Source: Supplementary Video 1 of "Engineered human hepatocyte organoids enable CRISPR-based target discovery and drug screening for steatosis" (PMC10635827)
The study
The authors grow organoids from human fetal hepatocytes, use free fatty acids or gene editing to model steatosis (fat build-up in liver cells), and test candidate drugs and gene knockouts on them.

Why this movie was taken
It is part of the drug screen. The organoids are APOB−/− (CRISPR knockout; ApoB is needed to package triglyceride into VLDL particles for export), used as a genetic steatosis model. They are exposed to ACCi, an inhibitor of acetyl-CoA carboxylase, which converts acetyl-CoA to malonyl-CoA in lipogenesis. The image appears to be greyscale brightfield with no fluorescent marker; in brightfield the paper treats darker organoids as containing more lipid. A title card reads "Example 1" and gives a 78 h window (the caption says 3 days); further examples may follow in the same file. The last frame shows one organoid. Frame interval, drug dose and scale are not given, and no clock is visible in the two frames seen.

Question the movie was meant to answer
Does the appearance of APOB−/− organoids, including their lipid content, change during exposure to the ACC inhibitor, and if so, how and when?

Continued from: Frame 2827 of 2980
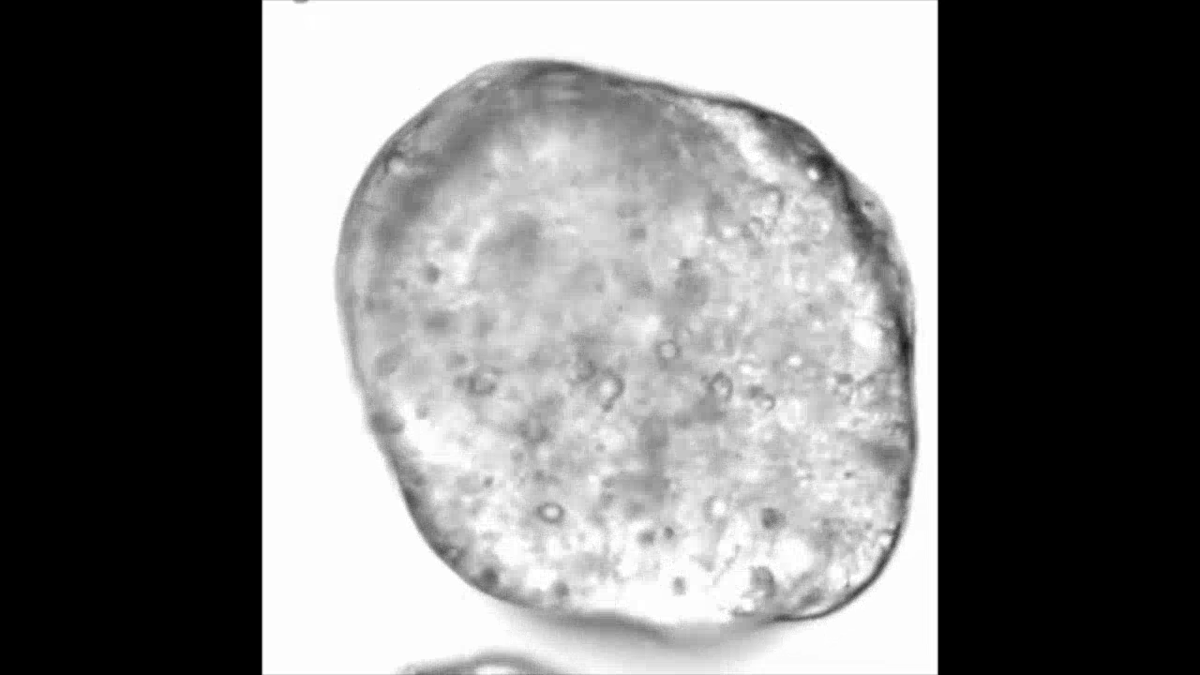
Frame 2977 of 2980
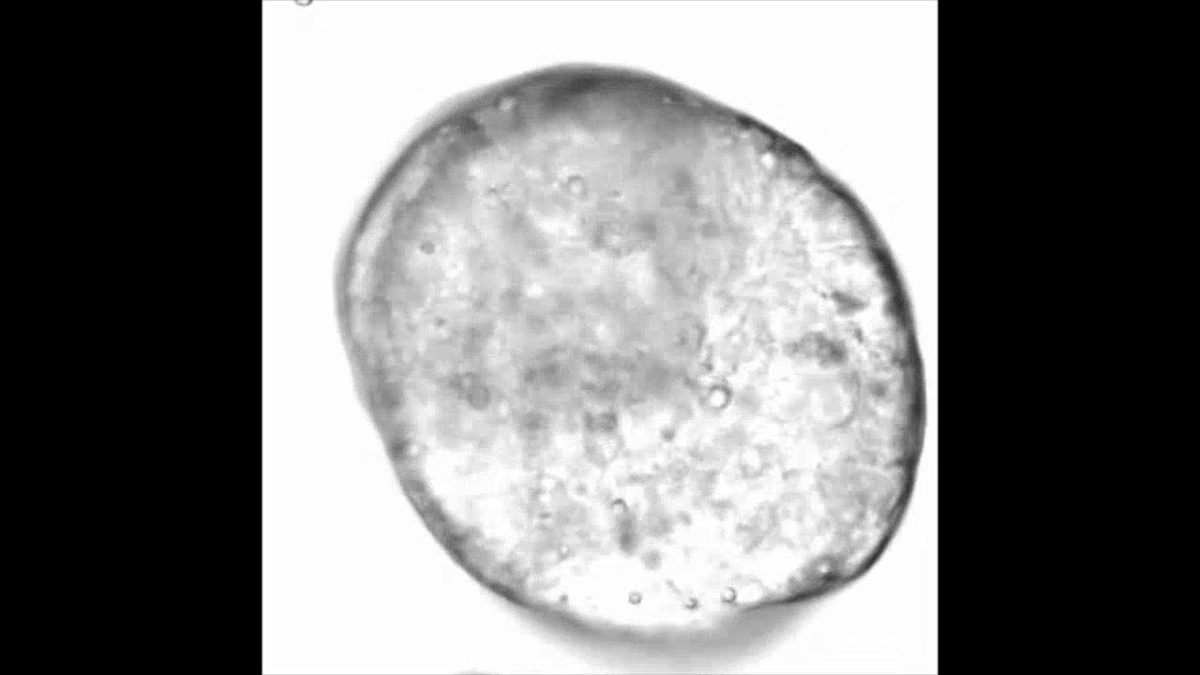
The third organoid's hepatocytes show little further change over the last 13 h or so, assuming even playback, and retain a small droplet pool that is slow to mobilise. Hazy grey spots in the right flank and lower pole become sparser, leaving pale, finely textured tissue, but the surroundings are already fully white and fine detail is soft, so this may be only a small fat loss or none. One ringed droplet right of centre appears to persist for most of the interval, and a few small ones still line the lower rim. The upper left and centre stay greyer, from thickness or remaining lipid. Two dark patches on the right flank, clear only at the end, could be dense cells or a focus change.

The cells keep reshaping the mass: a lower-right bulge and then a kink in the right rim smooth away, probably through cortical tension, without break-up.

All three organoids thus show partial, uneven thinning in intact tissue, compatible with ACC inhibition lowering stored triglyceride. Proof would need untreated APOB−/− controls and a lipid dye.

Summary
Hepatocytes store triglyceride in droplets and normally export part of it on ApoB. Without APOB that route is closed, so fat made by the cells accumulates. Blocking acetyl-CoA carboxylase should lower malonyl-CoA, slowing fat synthesis and releasing CPT1 so that mitochondria can burn fatty acids (PMC11621487).

Three organoids are shown in turn, each starting with many droplet-like inclusions (frames 97, 1061, 2101). Times assume even playback across 78 h. The first thins visibly within about a day and a half (by frame 463): its core becomes about 15% lighter relative to the background, then stops lightening at about 45 h, although droplets look sparser still by frame 829. The second's core returns to its starting darkness at about 30 h (frame 1423) and is darkest near 38 h (frame 1506) as the mass rounds up. It then clears in patches by about 60 h (frame 1789), with many droplets remaining. The third loses dark patches during the first half (frames 2095 to 2461) and is pale with scattered ringed droplets at the end (frame 2977). Throughout, the cells stay joined and keep reshaping the mass, so widespread death is an unlikely cause of the clearing.

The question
Partly answered. The organoids' appearance does change: dark, crowded inclusions or hazy cores give way to paler tissue over tens of hours, earliest in the first organoid (frames 97 to 463) and later and less completely in the second (frames 1506 to 1789). The third pales gradually (frames 2095 to 2461). In the first two the net paling exceeds the brightening of the background and reaches the rim, which supports falling lipid content, but none clears completely. In the third, the background is fully white from about halfway, so its later paling cannot be measured.

The movie cannot show that ACCi caused this, because it has no untreated APOB−/− control or clock. Nor does it measure lipid: no dye is used, softening focus hides droplets, and spreading (roughly a sixth in the first organoid, an eighth in the third) would itself lighten tissue. The three examples may also have been selected. The direction does agree with the study's drug screen, in which a commentary reports that ACC inhibitors reduced steatosis in APOB−/− organoids (PMC10068683).

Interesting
1. Discrete ringed droplets outlast the general haze (frames 1789, 2461, 2977). Small droplets may be consumed first, or fuse; fatty acid uptake could also sustain this pool. I am moderately sure of the persistence but not the cause. Live lipid dye with three-dimensional tracking, an ATGL inhibitor and fatty-acid-free medium would separate these.

2. Organoids clear on different schedules under the same stated treatment, and the second darkens before it clears. Rounding into thicker tissue could hide early loss; starting load or oxidative capacity could also set the pace. I am fairly sure that appearances differ, less sure that rates of fat loss do. Volumetric lipid imaging paired with oxygen consumption in many organoids, with and without a CPT1 inhibitor, would test this.

3. The organoids keep remodelling. The second loses its lobe and notch (frames 1057 to 1423). Large rounded compartments appear and fade: in the first organoid's smaller neighbour (clear by about frame 146, faded after about 706) and in the third, where they are clearest around frames 2220 to 2350 and fading by 2461. Cohesive cells under cortical tension could explain the rounding, of which I am fairly sure; that the compartments are lumens, perhaps related to bile canaliculi, is a guess, and they may simply leave the focal plane. Myosin inhibition and MRP2 or ZO-1 staining would test each, with untreated controls showing whether ACCi matters.

